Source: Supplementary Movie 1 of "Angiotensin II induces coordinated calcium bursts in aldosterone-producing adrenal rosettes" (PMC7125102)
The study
Cells of the zona glomerulosa (zG), the aldosterone-producing layer of the adrenal gland, are arranged in multicellular rosettes. The authors image calcium in zG cells kept in these rosettes in acute mouse adrenal slices, and ask how the hormone angiotensin II (Ang II) affects their signalling and whether the rosette plays a part.

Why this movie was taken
It is part of the basic description of zG calcium activity without and with Ang II. Slices (60-70 µm) come from mice expressing the calcium sensor GCaMP3 only in zG cells (AS-Cre crossed to floxed GCaMP3). The single greyscale panel is wide-field fluorescence, brighter when calcium rises; GCaMP3 is cytosolic, so nuclei look dark. Early labels read "Rosettes" and "zG", with two lines drawn along the zG layer. The basal period comes first; a later label, "+3nM AngII", marks Ang II treatment. Images were captured at 20 Hz and the video resampled to about 5x real time; many file frames are repeats. No clock or scale value is visible in the frames supplied.

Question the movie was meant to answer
What does calcium do in zG cells under basal conditions and with 3 nM Ang II, and how does activity compare between cells?

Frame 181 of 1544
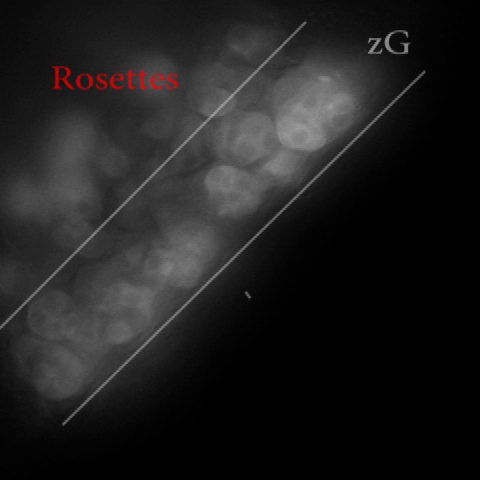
Zona glomerulosa cells sit just beneath the adrenal capsule and make aldosterone, with cytosolic calcium as the main link from stimulus to steroid synthesis. Here they are packed into rounded, tightly apposed clusters, the rosettes, strung along the tissue edge between the two guide lines. In other work, zG cells rest very negative because of background potassium channels, yet can fire slow voltage oscillations that admit calcium through voltage-gated channels, notably T-type. Ang II, via AT1 receptors and Gq, closes potassium channels and can release stored calcium. The experiment asks how 3 nM Ang II changes this activity, and whether neighbours in a rosette act together.

At this point the slice is still in its basal period. GCaMP3 fills the cytosol at modest, fairly even levels and leaves nuclei as dark discs, clearest in the brightest rosette; no cell stands out sharply from its neighbours as if caught in a large calcium rise. Rosettes differ in brightness, but sensor level, depth and focus could explain that as well as calcium can. Blurred signal inward of the zone probably comes from labelled cells out of focus, perhaps zG descendants that have moved inward. One frame cannot show whether the cells are silent or between spikes.

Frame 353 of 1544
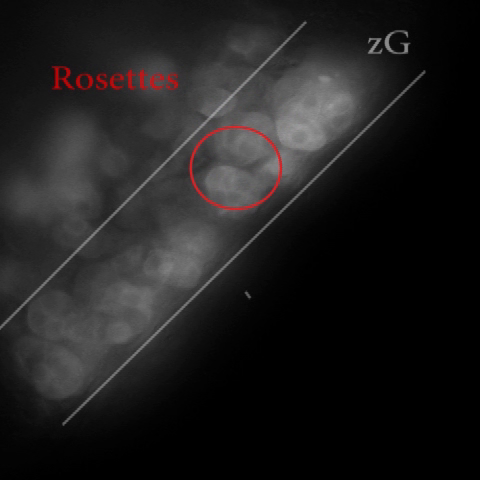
The zG cells are not being sampled over time here, because the authors hold one picture of the basal slice still while they label it. GCaMP3 in every cell, bright or dim, keeps the same pattern throughout, and only the marker moves. The lack of a flash is therefore no evidence that the cells are silent, although potassium conductance would be expected to hold them at rest; the picture gives a single instant of basal calcium, in which no cell stands out as caught in a large rise.

What becomes clearer is the tissue's organisation. The authors' marker encircles the large bright rosette, then its dimmer neighbour, and is now moving on toward the next. Each rosette is a compact group of cells pressed together, with a dark cleft separating some groups, probably unlabelled stroma or capillary. In other work, about 10-15 zG cells meet at one centre through adherens junctions, and a laminin-rich basement membrane wraps each cluster [PMC7125176]. That arrangement could favour communication within a rosette, but a still image cannot show it.

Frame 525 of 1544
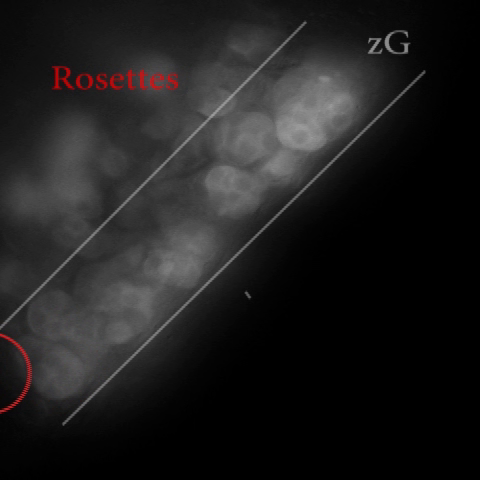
The zG cells are still shown at the same held instant, so the basal picture cannot change and says nothing about slow calcium loading, slice health or spikes. The even, modest GCaMP3 around dark nuclei fits cells near rest, but that rests on one moment only, and sensor level alone could set it.

The authors' marker has now passed along the zone and is leaving at its far end, having picked out a small compact rosette of a few abutting cells and dimmer groups beyond it. The zG here is therefore a chain of separate cell clusters rather than an even sheet. If contact within a cluster matters for signalling, cells sharing a rosette should tend to become active together more than cells in different rosettes; nothing yet tests that.

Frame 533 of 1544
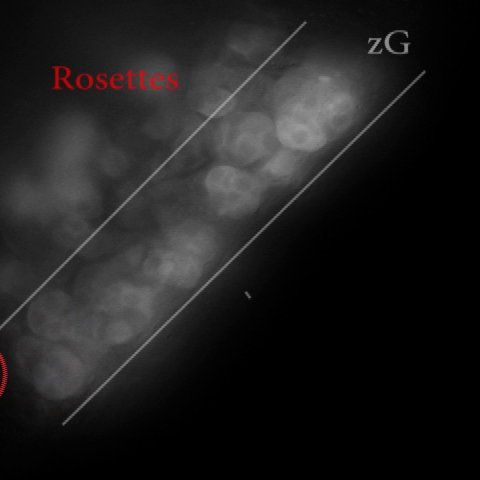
The zG cells do not change in this very short interval, and could not, because the same still picture of the basal slice is being held while the authors' marker leaves. GCaMP3 in the bright rosettes and in the dimmer groups at the far end is the same instant as before. In other work zG calcium spikes recur within bursts at intervals of seconds or less, so only a running recording can tell a resting cell from one between spikes.

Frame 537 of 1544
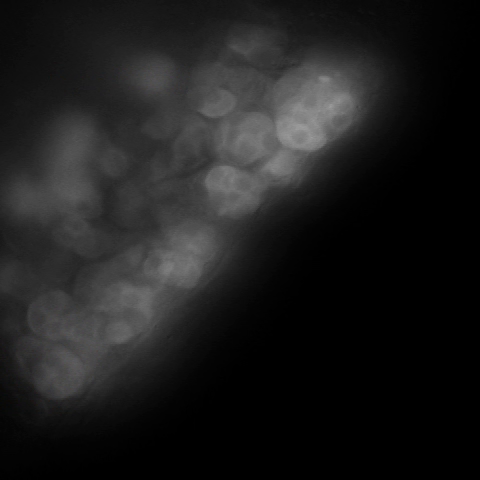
The zG cells show no calcium change in this step: the guide lines and labels vanish and uncover tissue, while GCaMP3 in every rosette and in the cells inward of the zone stays the same. The layer is still seen at one held basal instant.

What the removal does reveal is anatomy. A rounded cell inward of the second rosette, previously crossed by a guide line, carries a bright crescent of cytosol around its dark nucleus, and blurred labelled cells lie deeper still. Labelled tissue therefore extends inward of the authors' zG line, either as deeper parts of the zone out of focus or, probably for some cells, as zG descendants that have moved inward. Their brightness here reports steady sensor content and focus as much as calcium.

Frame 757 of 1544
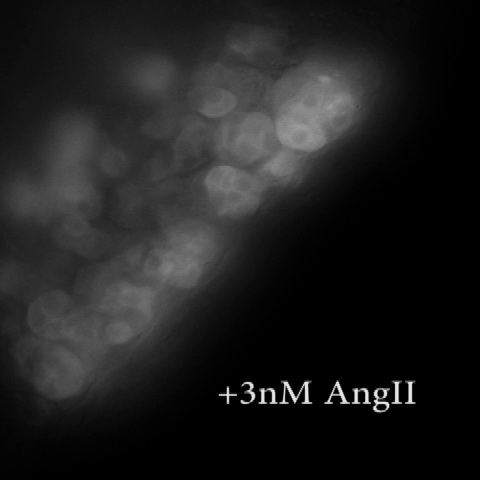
The zG cells' answer to Ang II cannot be judged yet, because the treatment label fades in over the same held picture. GCaMP3 is unchanged in the large capsular rosette, the compact one below it and the dimmer groups along the zone, as it must be in a still, so this neither shows nor rules out an early release of stored calcium. It also means the movie has so far given one basal instant rather than a running basal record.

In the slice itself, Ang II would have to arrive by perfusion and diffusion, bind AT1 receptors and act through Gq before cells depolarise. Some delay is therefore expected, but the label does not show when the peptide reached the cells.

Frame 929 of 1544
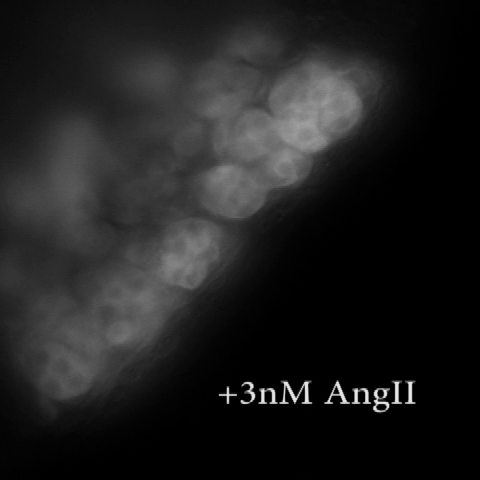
The recording now runs, under the Ang II label, and one zG cell near the capsule in a far rosette produces the first unmistakable calcium signals while nearly all others stay quiet. It starts at the same level as in the held picture, then jumps by more than half within a few frames, partly recovers, jumps again and falls almost to its starting level; after a pause it fires a second pair and declines. Paired spikes with recovery suggest calcium entry followed by clearance, probably as the cell depolarises and voltage-gated channels open in bursts; in other work these oscillations are voltage-driven and do not depend on release from the endoplasmic reticulum [PMC12598149].

The cells pressed against it do not flare with it, so contact within a rosette has not been enough to recruit them. Without a running basal record the link to Ang II stays provisional: this may be a spontaneously active cell, with the peptide still diffusing in. The tissue's slow change is different. Rosettes gain crisp rims and nuclei while inner cells blur, with one brief blur of the whole field, so it is focus drift rather than a layer-wide calcium rise.

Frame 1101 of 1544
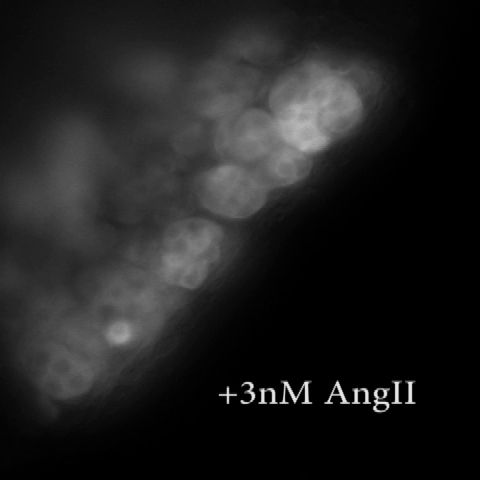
Only two places in the zG are active for most of this interval: the single far cell and a patch of abutting cells in the central rosette. The far cell fires six times, recovering incompletely when spikes come close together. The central patch flares three times, the later two smaller, brightening around its dark nuclei. Its peaks sometimes fall near the far cell's and sometimes do not, so the two sites are not locked. Elsewhere GCaMP3 is flat, now that focus has settled, which makes this the best quiet reference in the movie, though the label already reads Ang II.

At the very end a block of neighbouring cells in the lower part of the large rosette rises together, while cells across an internal boundary and the adjoining rosettes change little. Two patches of several cells rising as units are the first hint of shared activity within a rosette. Coupling through cell contacts could align their depolarisations, but similar Ang II exposure, or light scattered from one strongly active cell, could also explain it.

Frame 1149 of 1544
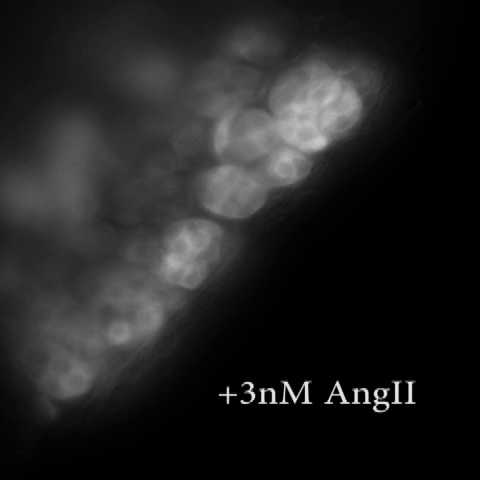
Nearly the whole zG layer switches on within this short interval, after more than 300 frames in which only one cell and one patch were active. The lower block of the large rosette, already raised, climbs further and stays high. Cells in the second, small and compact rosettes, the farthest rosette and the central rosette all begin to rise, mostly within about 40 frames of one another. A crescent-shaped cell on the inner edge of the second rosette pulses twice, the small rosette's cell climbs in steps without recovering, and a cell beside the single far cell lights up for the first time. Blurred labelled cells well inward of the layer rise too, so the response reaches tissue not in contact with the visible rosettes.

Rises start at both ends of the layer and between them rather than spreading out from the far cell. That points to a shared trigger, probably Ang II reaching an effective level, more than to neighbours igniting one another. Offsets within rosettes show that each cell still has its own threshold. The sustained first rise in some cells could include release from stores through Gq, a guess; repeated pulses fit voltage-gated entry.

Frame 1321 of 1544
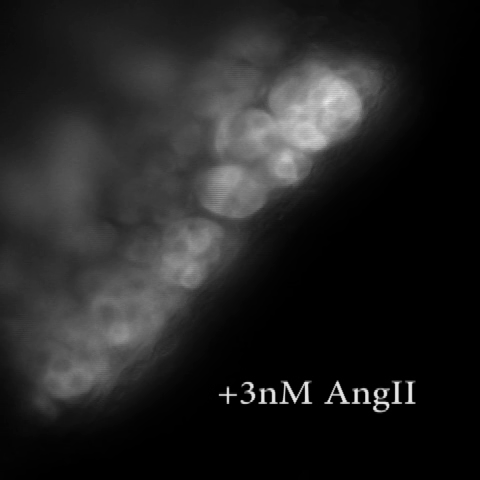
Ang II-treated zG cells now cycle repeatedly, but with very different rhythms from cell to cell. The crescent cell of the second rosette fires about ten times, roughly every 15 frames, while the main body of that rosette barely responds. In the large rosette the lower block flares and subsides several times, at times with only its capsule-side tip, and by the end the lobe across the internal boundary takes its turn. The small rosette's cell decays slowly from its first rise, then fires twice. In the central rosette an inner cell flares twice before a cell nearer the capsule starts its own series. A cell at the capsular edge beyond the large rosette also fires.

The single far cell does something else: after one flare it holds a raised level for about 100 frames while its neighbour spikes and recovers beside it. The inward, blurred cells mostly decay slowly, one or two with broad second rises. Troughs in the large rosette stay well above their level before recruitment, so spikes ride on a raised floor, partly real and partly scattered light. Recurring spikes fit bursts of voltage-gated entry; shifting partners suggest loose local coupling at most, and chance overlap remains possible.

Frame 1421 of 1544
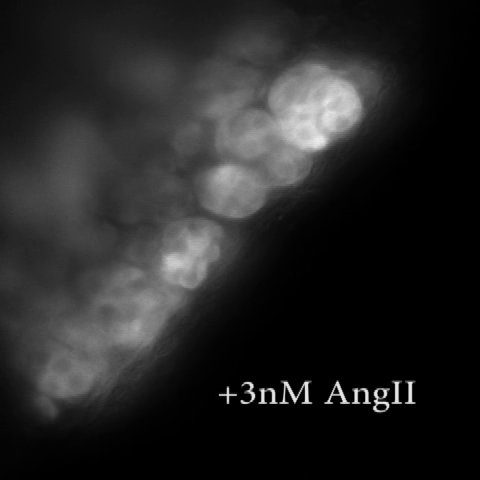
Ang II-treated zG cells keep cycling, and new ones join. The main body of the second rosette, nearly quiet until now, steps up partway through and begins to oscillate, and a faint cell group inward of the far rosettes starts near the end. In the large rosette the lower block flares strongly twice around its dark nuclei, subsides and rises again more modestly as the upper and capsule-side lobes also peak. The small rosette's cell fires its tallest spike and then fades. The single far cell comes down from its long raised level, fires one broad spike and falls.

The inner side of the compact rosette becomes one of the most regular oscillators, spiking about every 15 frames. Across the dark cleft, cells of the central rosette spike throughout and brighten together twice late in the interval. One of those times coincides with a compact-rosette spike and the other does not, so the two rosettes run at their own pace rather than in fixed opposite phase. Independent rhythms argue against a common pulse driving each cycle. Each cell probably oscillates through voltage-gated entry, and overlap is commoner inside a rosette than across a cleft, though stacked cells and scattered light also favour that.

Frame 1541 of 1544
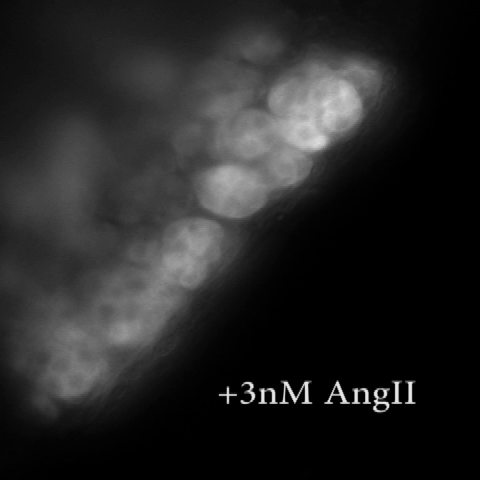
Ang II-treated zG cells keep cycling to the end of the movie. In the large rosette the lower block flares several times, most strongly late on, while the capsule-side lobe peaks at other times. The central rosette's inner cells flare strongly twice with smaller spikes around them, and the compact rosette keeps its rapid, regular rhythm. Activity also ends in places: the second rosette's crescent cell, firing regularly since recruitment, falls quiet near the end, and that rosette's main body subsides before a last small rise. The cell at the capsular edge fires again after a long silence. Bursts therefore stop and restart cell by cell.

The layer's average signal is now level, about a fifth above the quiet period before recruitment, because cells out of step sum to a steady total and troughs in many stay raised. Part of that floor is scattered light. Clearance keeps pace with entry well enough for spikes to recur, without a full return to rest. Lobes of one rosette peak together in some cycles and apart in others, so coupling, if real, is local and variable. Ang II probably recruits and sustains oscillators, but blocking cell contact or calcium channels would be needed to test the mechanism.

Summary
Zona glomerulosa cells make aldosterone when cytosolic calcium rises. From other work, potassium conductance holds them near rest and Ang II depolarises them, evoking bursts of voltage-driven calcium oscillations that do not depend on release from the endoplasmic reticulum [PMC12598149]. From frame 181 to about 757 the movie holds one still of the basal slice under its labels, including the fading in of the Ang II label, so it gives a single quiet instant. Once the recording runs, one far cell spikes repeatedly and, from about frame 975, a patch in the central rosette joins it; the rest stay quiet to about frame 1095, apart from focus drift. Between about 1095 and 1149 nearly every rosette, and blurred cells further inward, begin to rise, probably as Ang II becomes effective. From then to the end cells cycle at their own rhythms, some as often as every 15 frames, on a raised floor. This fits excitable cells recruited together by a shared stimulus and then firing individually timed bursts of calcium entry.

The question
The movie answers this partly. It contains no running basal record, so basal activity is not measured; the nearest reference is the mostly quiet stretch before frame 1095, which is already labelled Ang II. With 3 nM Ang II the main response is recruitment: one cell and one patch become nearly the whole layer within about 50 frames. Cells then differ in onset, rhythm and amplitude. The second rosette's crescent cell spikes about every 15 frames, its rosette's main body joins only near frame 1366, and the far cell holds a raised level for about 100 frames. The layer average rises by about a fifth and levels off while single cells keep cycling. After recruitment, signals within a rosette are modestly correlated (median about 0.2), whereas equally close regions in different rosettes are not (about 0). That supports rosette-level overlap above chance, but the difference disappears when surrounding light is subtracted, which would also remove truly shared activity. Neither strict synchrony nor true coupling is shown.

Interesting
First, the large rosette behaves as subgroups: its lower block and capsule-side tip usually rise together, while the capsule-side lobe is almost independent of them. In other work some larger glomeruli contain more than one rosette [PMC7125176], so this may be two rosettes in one cluster. Confidence is moderate; staining its basement membrane and cadherins after imaging would test it.

Second, the far cell spikes some 300 frames before the layer responds, yet its immediate neighbour stays silent until the general recruitment and afterwards shows no correlation with it. It is probably a more excitable cell rather than a leader. Confidence is moderate for the pattern and low for the cause; a running basal recording, and photostimulating that cell, would help.

Third, the blurred labelled cells inward of the zone do respond, rising with the layer at about frames 1125-1150. Their signal then decays over about 100 frames, and some show a few broad later rises instead of rapid spikes. They may be zG descendants with different excitability, or several deep cells blurred together. Confidence in the response is good, in the cause low; confocal imaging at that depth with zonal markers would distinguish these.

